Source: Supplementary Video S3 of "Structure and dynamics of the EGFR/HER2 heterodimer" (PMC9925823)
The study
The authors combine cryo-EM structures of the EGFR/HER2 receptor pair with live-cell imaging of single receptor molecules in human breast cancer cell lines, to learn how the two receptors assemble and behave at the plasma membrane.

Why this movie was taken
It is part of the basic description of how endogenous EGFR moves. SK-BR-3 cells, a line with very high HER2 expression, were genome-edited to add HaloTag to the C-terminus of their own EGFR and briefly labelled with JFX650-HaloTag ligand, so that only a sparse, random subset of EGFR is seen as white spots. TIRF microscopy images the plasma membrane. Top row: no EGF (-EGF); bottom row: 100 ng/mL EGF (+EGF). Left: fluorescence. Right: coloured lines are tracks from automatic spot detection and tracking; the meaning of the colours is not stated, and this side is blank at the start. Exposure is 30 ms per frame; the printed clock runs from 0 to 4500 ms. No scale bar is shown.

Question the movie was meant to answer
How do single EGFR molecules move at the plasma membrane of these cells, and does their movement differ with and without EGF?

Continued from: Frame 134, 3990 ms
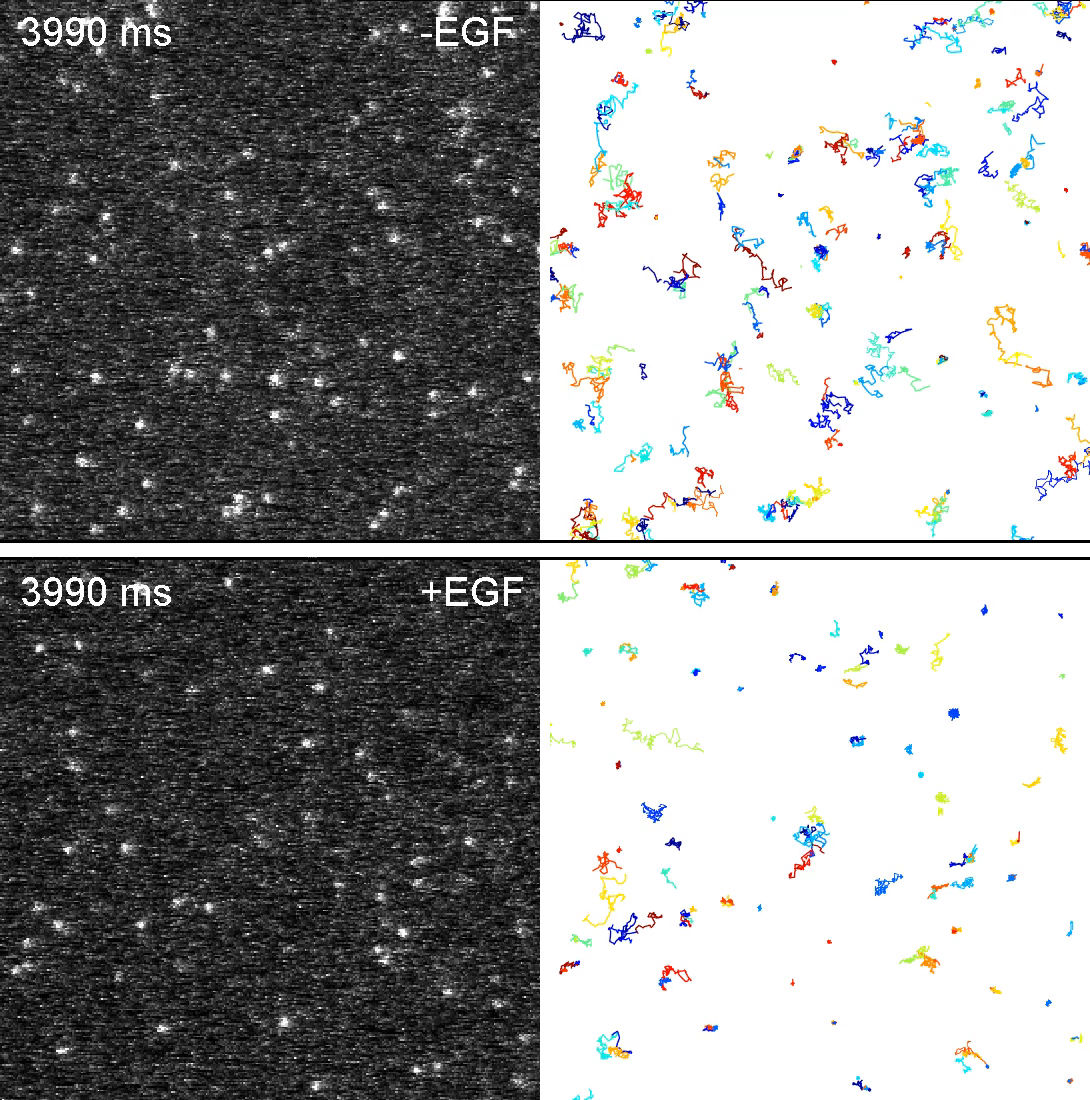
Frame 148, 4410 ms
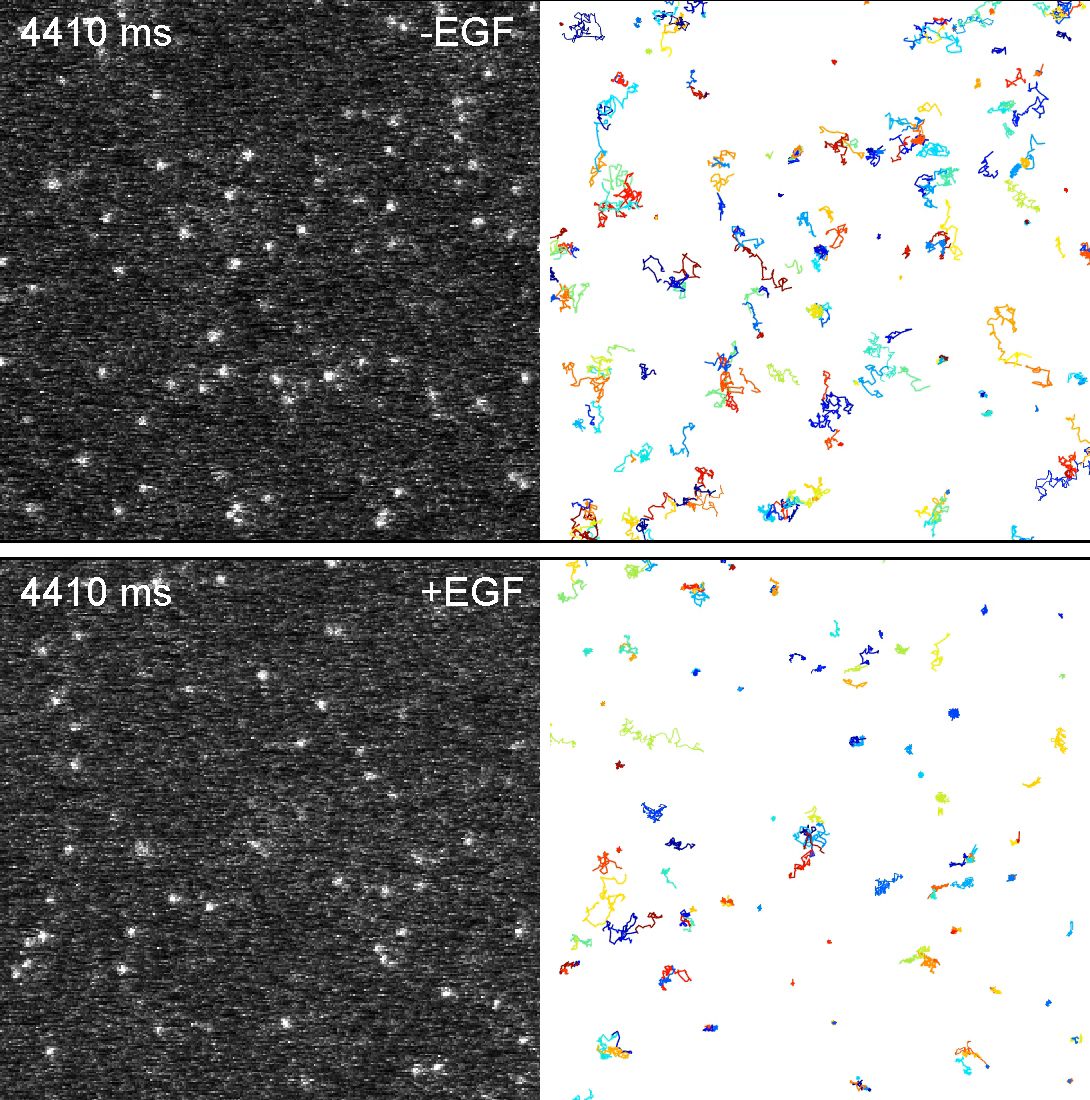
EGFR with EGF remains mostly confined, with a small number of receptors slipping or hopping. Near the top, the receptor that had been wandering since its hop moves on from about 4200 ms by roughly two spot widths. The bright receptor near it, held until now, also begins to creep, by less than one spot width; gradual slipping from a loose anchor is possible. Left of mid-cell, a compact receptor shifts by about 4140 ms, then lingers nearby, like a hop between small compartments. Two mid-cell row members still hold, but the outer left one edges away. On the upper left, a spot appears by about 4350 ms beside an older dot-like track, probably dye recovery in a still-held receptor.

Without EGF, the mobile receptor that had approached its neighbour near the centre turns back by about 4110 ms. Its single continuous track returns most of the way it came, and by 4410 ms the two are well apart, so this was a visit and not a lasting complex. The adjoining lobes at the lower edge stay together throughout, so prolonged local confinement still occurs without added ligand. Another receptor, left of mid-cell, extends its loop.

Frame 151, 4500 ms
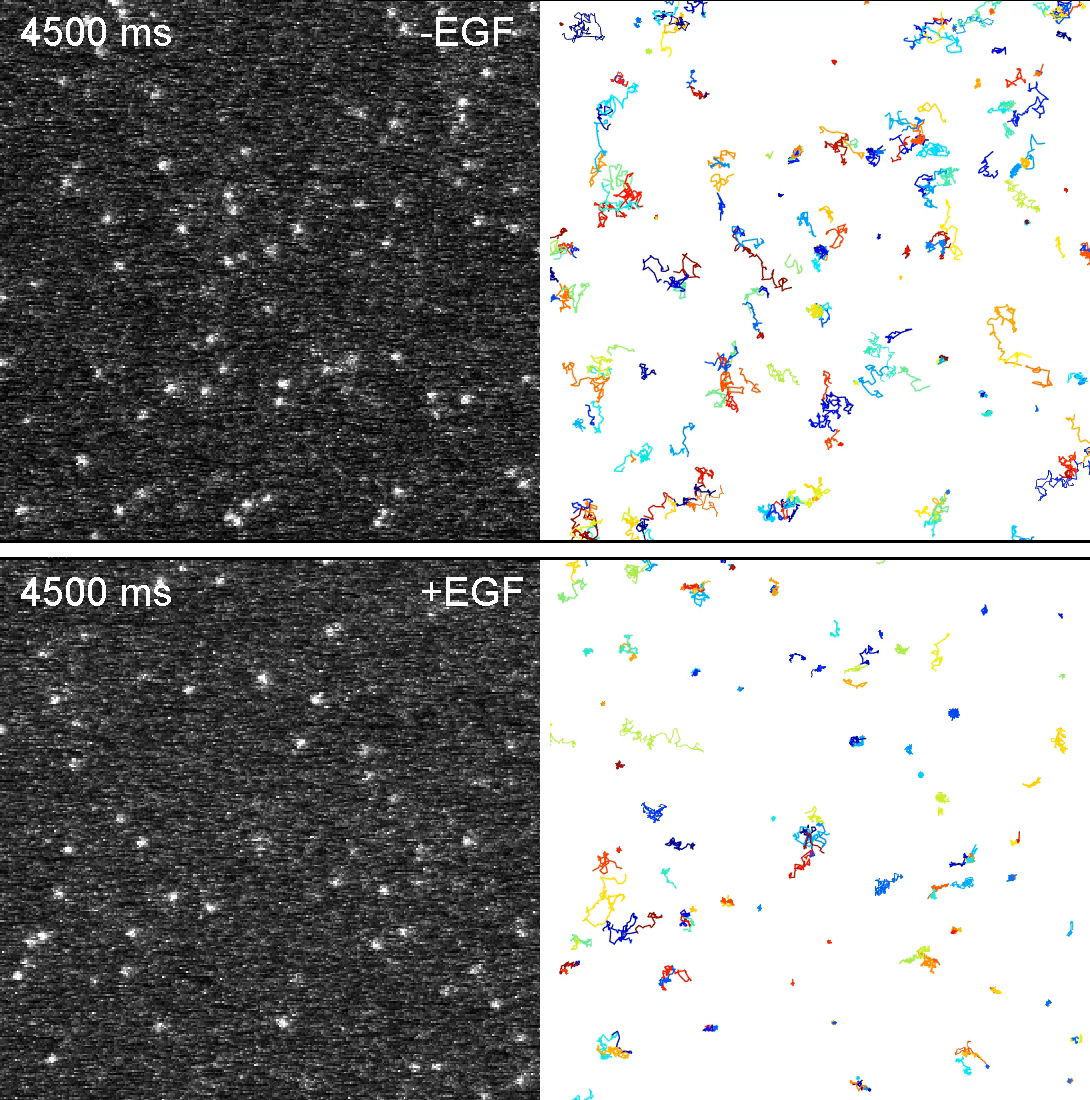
EGFR hardly extends its tracks over these last 90 ms in either condition, though close neighbours still shift. Without EGF, the adjoining lobes at the lower edge open slightly by 4440 ms and now form a loose chain with a third receptor, which favours separate receptors in a shared area over one rigid complex. With EGF, two mid-cell row members and most receptors near the top hold position. Beyond the row, a doublet looks like one compact spot from 4470 ms; the remaining signal sits where one member already was, so the other dye has probably dimmed, and binding is not shown.

The completed tracks answer the movie's question qualitatively: without EGF, many receptors wander through loops and tangles beside a smaller fixed group, while with EGF more stay in tiny areas beside a mobile minority. EGF probably promotes assembly and anchoring, but the partners and anchors are unlabelled, and one field per condition gives no diffusion rates.

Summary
EGFR moves in the membrane plane by thermal diffusion, limited by whatever it binds or bumps into. In other work, EGF opens its extracellular region, and the receptor pairs with EGFR or HER2, recruiting adaptors and endocytic machinery. At 0 ms, receptors lie scattered in both conditions, slightly denser without EGF. By 270 ms they differ: without EGF many tracks form hooks and loops, while with EGF most remain near dots. From 1290 to 4500 ms, most receptors without EGF keep escaping, revisiting and lingering, so their tracks become wide tangles, although a smaller group stays fixed. With EGF, most receptors stay in small areas: one in the mid-cell row and another in the lower cell occupy nearly the same places at 0, 1290, 2340, 3150 and 4500 ms. A minority still wanders, and some held receptors slip or hop away (about 2040–2250 and 3240–3330 ms). Neighbours meet and part in both conditions. Probably EGF promotes assembly and anchoring, but HER2, clathrin and the cortex are unlabelled.

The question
Without EGF, single EGFR molecules mostly wander irregularly, with pauses and local revisiting. With EGF, more are confined, though mobile and held receptors occur in both conditions. About 480 ms later, a signal still lies at roughly the same place for about 40% of receptors without EGF and 65% with it, against a few percent by chance. The number of signals stays steady in both conditions, so bleaching alone does not explain the compact tracks. The 1290, 2340, 3150 and 4500 ms frames show the difference best. In the companion movies, EGF confines EGFR even more strongly in SUM159 cells, whereas HER2 in SK-BR-3 cells shows about the same persistence with and without EGF. HER2 outnumbers EGFR roughly 25-fold there (PMC8623301), so most HER2 may simply have no EGFR partner. One field per condition, no scale bar and unstated time after EGF addition leave diffusion rates and cell-to-cell variation unknown, and dimerization is not shown.

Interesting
First, about ten EGFR signals without EGF, roughly a sixth of those visible, keep one position for at least two thirds of the movie, compared with about a third with EGF. They could be preformed assemblies, receptors at clathrin or cortical sites, or dye stuck to glass. In other work EGFR becomes immobile in clathrin-coated pits without needing ligand (PMC4648588). Their immobility is clear, its cause unknown. Imaging unedited labelled cells, clathrin, and cells with HER2 depleted or autocrine ligands blocked would help.

Second, labelled neighbours repeatedly blend and separate. With EGF, two receptors overlap at about 1170–1290 ms and then part, and another pair stays loosely together from about 1980 to 2970 ms. Shared compartments or fleeting binding are possible; I am moderately confident that these are not long-lived dimers. Measured EGF-bound EGFR dimers last only about 0.8 s on average (PMC4375452), so brief true dimers cannot be excluded. Two-colour tracking with a dimerization-deficient EGFR and mild actin disruption could separate these causes.

Third, faint, smeared signals and overlapping tracks recur near the centre of the EGF-treated cell. They could mark a fluid membrane patch or EGFR on a vesicle just inside. Confidence is low; membrane and early-endosome markers with varied TIRF depth would test it.

